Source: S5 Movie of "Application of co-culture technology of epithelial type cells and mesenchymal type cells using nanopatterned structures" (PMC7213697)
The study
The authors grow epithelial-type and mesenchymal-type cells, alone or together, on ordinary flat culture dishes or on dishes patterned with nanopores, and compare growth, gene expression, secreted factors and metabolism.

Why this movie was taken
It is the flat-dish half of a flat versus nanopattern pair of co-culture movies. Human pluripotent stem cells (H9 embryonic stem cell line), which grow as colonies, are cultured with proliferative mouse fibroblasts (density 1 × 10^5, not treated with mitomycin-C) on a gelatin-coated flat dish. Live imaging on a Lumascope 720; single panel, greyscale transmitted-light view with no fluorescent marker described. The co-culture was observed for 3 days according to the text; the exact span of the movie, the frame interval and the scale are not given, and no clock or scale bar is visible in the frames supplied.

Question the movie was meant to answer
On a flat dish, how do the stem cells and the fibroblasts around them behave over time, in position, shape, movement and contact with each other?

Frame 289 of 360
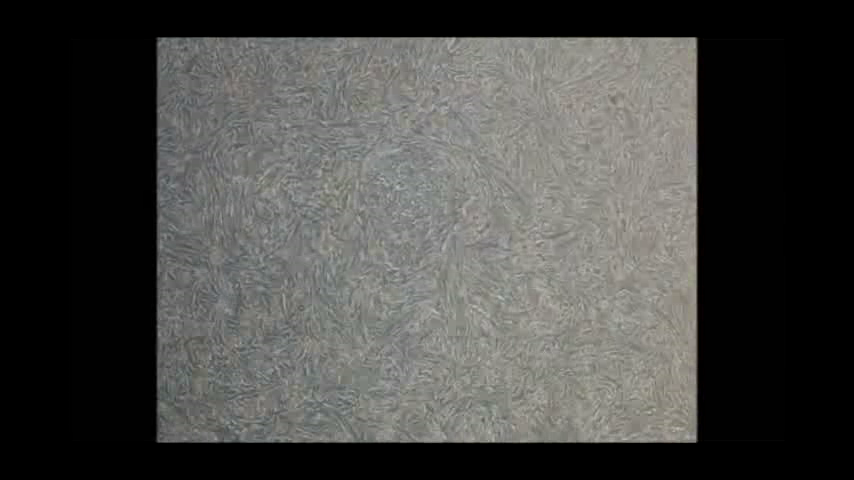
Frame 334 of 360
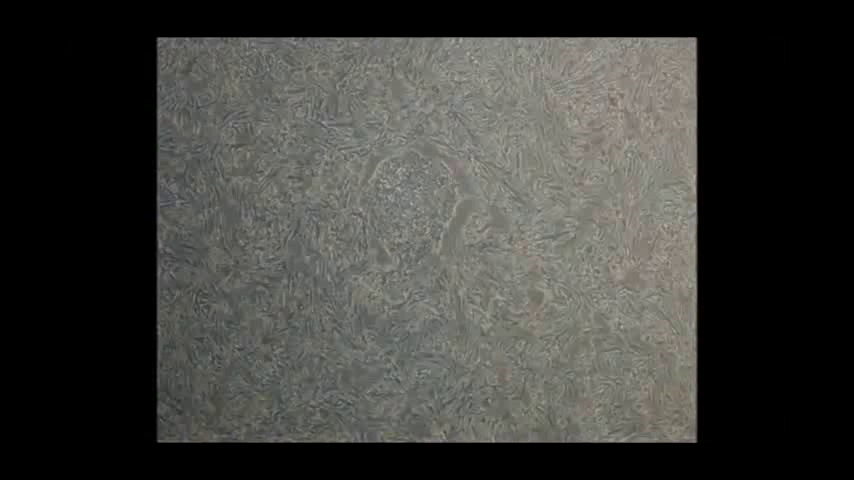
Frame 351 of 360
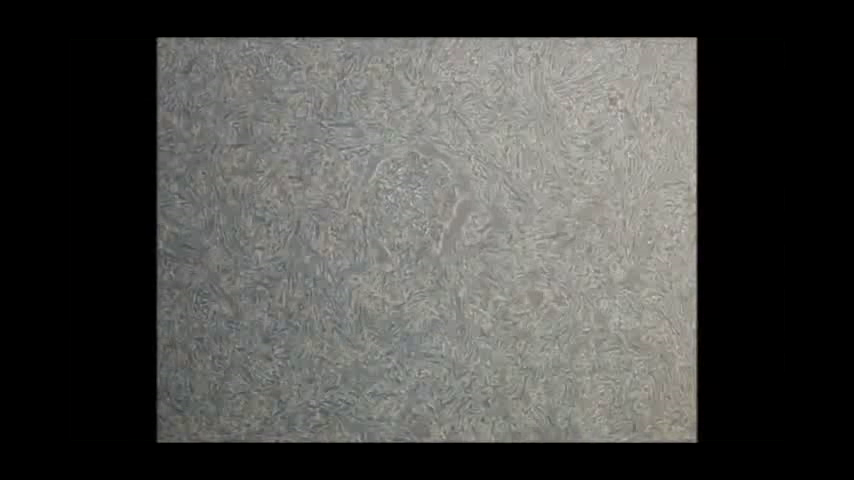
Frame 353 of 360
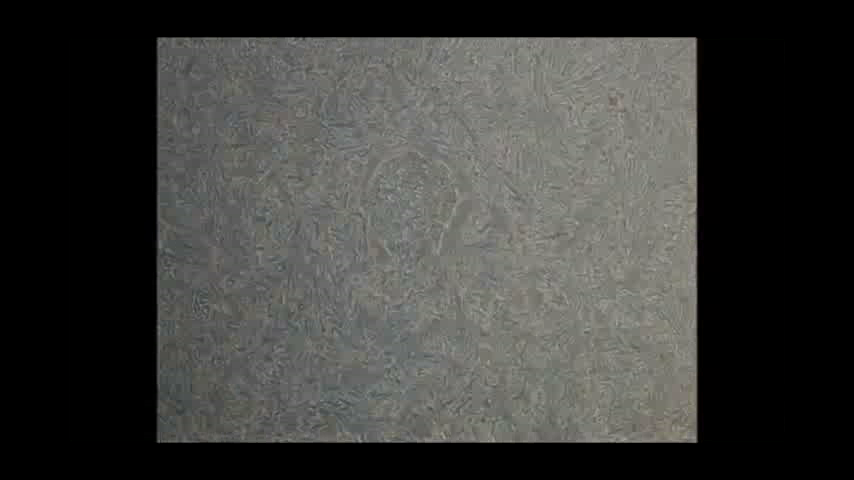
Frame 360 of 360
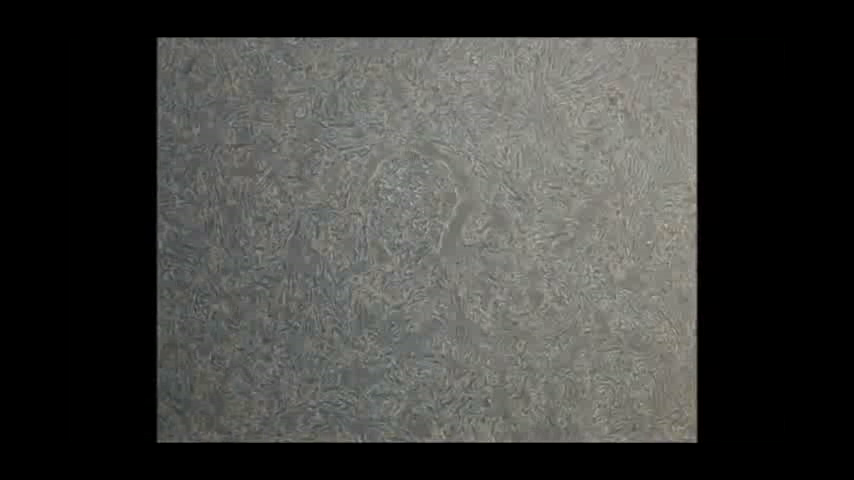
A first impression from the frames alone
Fibroblasts do not enter the space the colony vacates. Seen: the strip is visible by about frame 298, widens to about frame 334, and stays smooth and open to the end with no resolvable spindle crossing it. Early in the movie the fibroblasts rearranged completely within about a dozen frames. Known: fibroblasts at a free edge usually migrate into open space, as in scratch assays, when they stop only because neighbours block them. Inference: lack of room alone does not easily explain the late arrest. The cells may have become non-motile through spent medium, quiescence or anchoring in their own matrix, or the strip may be a poor substrate or already covered by thin cells. This weakens my crowding explanation and uses the colony's retraction as an unplanned wound assay.

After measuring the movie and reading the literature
Frozen fibroblasts leave a shrinking colony's gap open
In one movie of one stem-cell colony, a smooth strip about 14 pixels wide appears when the colony pulls back and stays visible to the end, but the fibroblasts beside it had already stopped moving about 100 frames earlier and the image cannot show whether the strip is truly empty.

What cannot be tested comes first: nothing in this unlabelled movie shows that the strip is bare, how much time passed, or why the fibroblasts stopped. Everything below is one colony in one movie.

The strip is real. The colony's lower-right edge slides inward about 11 pixels between frames 281 and 321 and stops, leaving a featureless band 14-15 pixels wide to the end. A clear fall in texture is found in only 2 of 12 directions round the colony, with a third borderline, and not at all at 120 degrees, so the claim is confined to this flank.

The fibroblasts do not fill it. Between frames 290 and 358, 27 of the 30 nearest fibroblast tiles match best at zero displacement, 2 moved one pixel and 1 had no match; from 315, all 30 are at zero. Early in the movie none of the same 30 is. Six of six narrow-band matches beside the strip starting at 300 or 315 give zero. Against this, a simple edge rule puts the fibroblast border 3-4 pixels further in late, one weak match starting at 285 gives 5 pixels inward, and 42 of 301 field tiles register more than a pixel. A small advance while the strip was opening is therefore possible; closure is not.

Timing changes the meaning. The whole field slows from about frame 125 and is nearly still by 180, about 100 frames before the strip opens. The strip opened beside a frozen layer. At 0.05-0.09 pixels per frame, the cells would cover only 2-4 pixels in the frames left, so non-closure follows from the arrest and says little more about its cause. The nanopattern co-culture freezes too, later, but its colony does not retract; sparse fibroblasts alone do not freeze.

The first reader's inference is partly supported: crowding alone sits awkwardly with stillness next to room, but quiescence, spent medium, anchoring and decline are not separated. And the room is unproven: the living colony once had equally low texture (0.14-0.18), so thin cells would not show.

The paper already gives the sequence, fibroblast inactivity followed by colony 'extrication'. It does not mention the unfilled strip in the text found, and Fig 2 does not resolve it; S1 and S3 Figs could not be displayed. Contact-inhibited 3T3 cells facing a scratch synthesise DNA by 24 h, so lasting non-response would be of interest if shown. What is left as new is a single unfilled strip, most simply an arrested layer staying arrested.

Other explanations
(1) Strip not open, but covered by flat cells, overlaid fibroblast sheet or colony matrix: about 20%. For: paper says fibroblasts overlay colonies on flat dishes; living colony is equally smooth. Against: bright halo on the colony side. Not excluded.
(2) Too short a watch, or a shorter late interval: about 10%. For: about 45 frames at full width, no clock. Against: colony edge moves 0.2-0.3 px/frame at 281-321 while fibroblasts match at zero; arrest is gradual. 
(3) Repulsive or poor substrate: about 4%. For: former colony footprint. Against: distant fibroblasts are equally still. 
(4) Failing culture (toxicity, CO2 or heat loss): not separable from quiescence; inside the leading account. For: granular, detaching colony, colony edge also stops at about 320. 
(5) Focus, codec or registration artefact: about 1%.

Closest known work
Nearest on this experiment: PMC7213697 (opened): same movie, reports fibroblast inactivity then colony detachment. Left as new: only that the exposed strip stays unfilled to the end, in one colony.
Nearest outside: PMC4671069 (opened by passages): contact-inhibited Swiss 3T3 facing a scratch were synthesising DNA at 24 h while distant cells were not. Same: quiescent dense mouse fibroblasts, new free edge. Differs: they respond; abrasive wound, 24 h, serum medium.
PMC3167843 (opened by passages): damage-free clearing of an epithelial sheet; free space alone induces movement at the leading edge. Opposite outcome, other cell type.
PMC4298362 and PMC9371707 (abstracts only): confluent arrest; serum-stimulated sheet movement on exit from keratinocyte quiescence. 
No paper found on fibroblasts not refilling a pluripotent colony's footprint (10 searches of open papers, titles and abstracts only).

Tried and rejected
Smooth-pixel mask: failed its control, 32-50% of the far field counted as smooth. Lag-1 correlation and flow: dominated by flicker and codec. Radial claim of gaps on six flanks: by eye in a check, not upheld by texture in a check, withdrawn. Early colony-edge retreat (about 5 px, frames 1-75, fibroblasts staying in contact) as a positive control for refilling: too small, and fibroblasts may have pushed. One early patch match (r 0.73 at search limit) treated as shading. Scripts without output or failing were rerun.

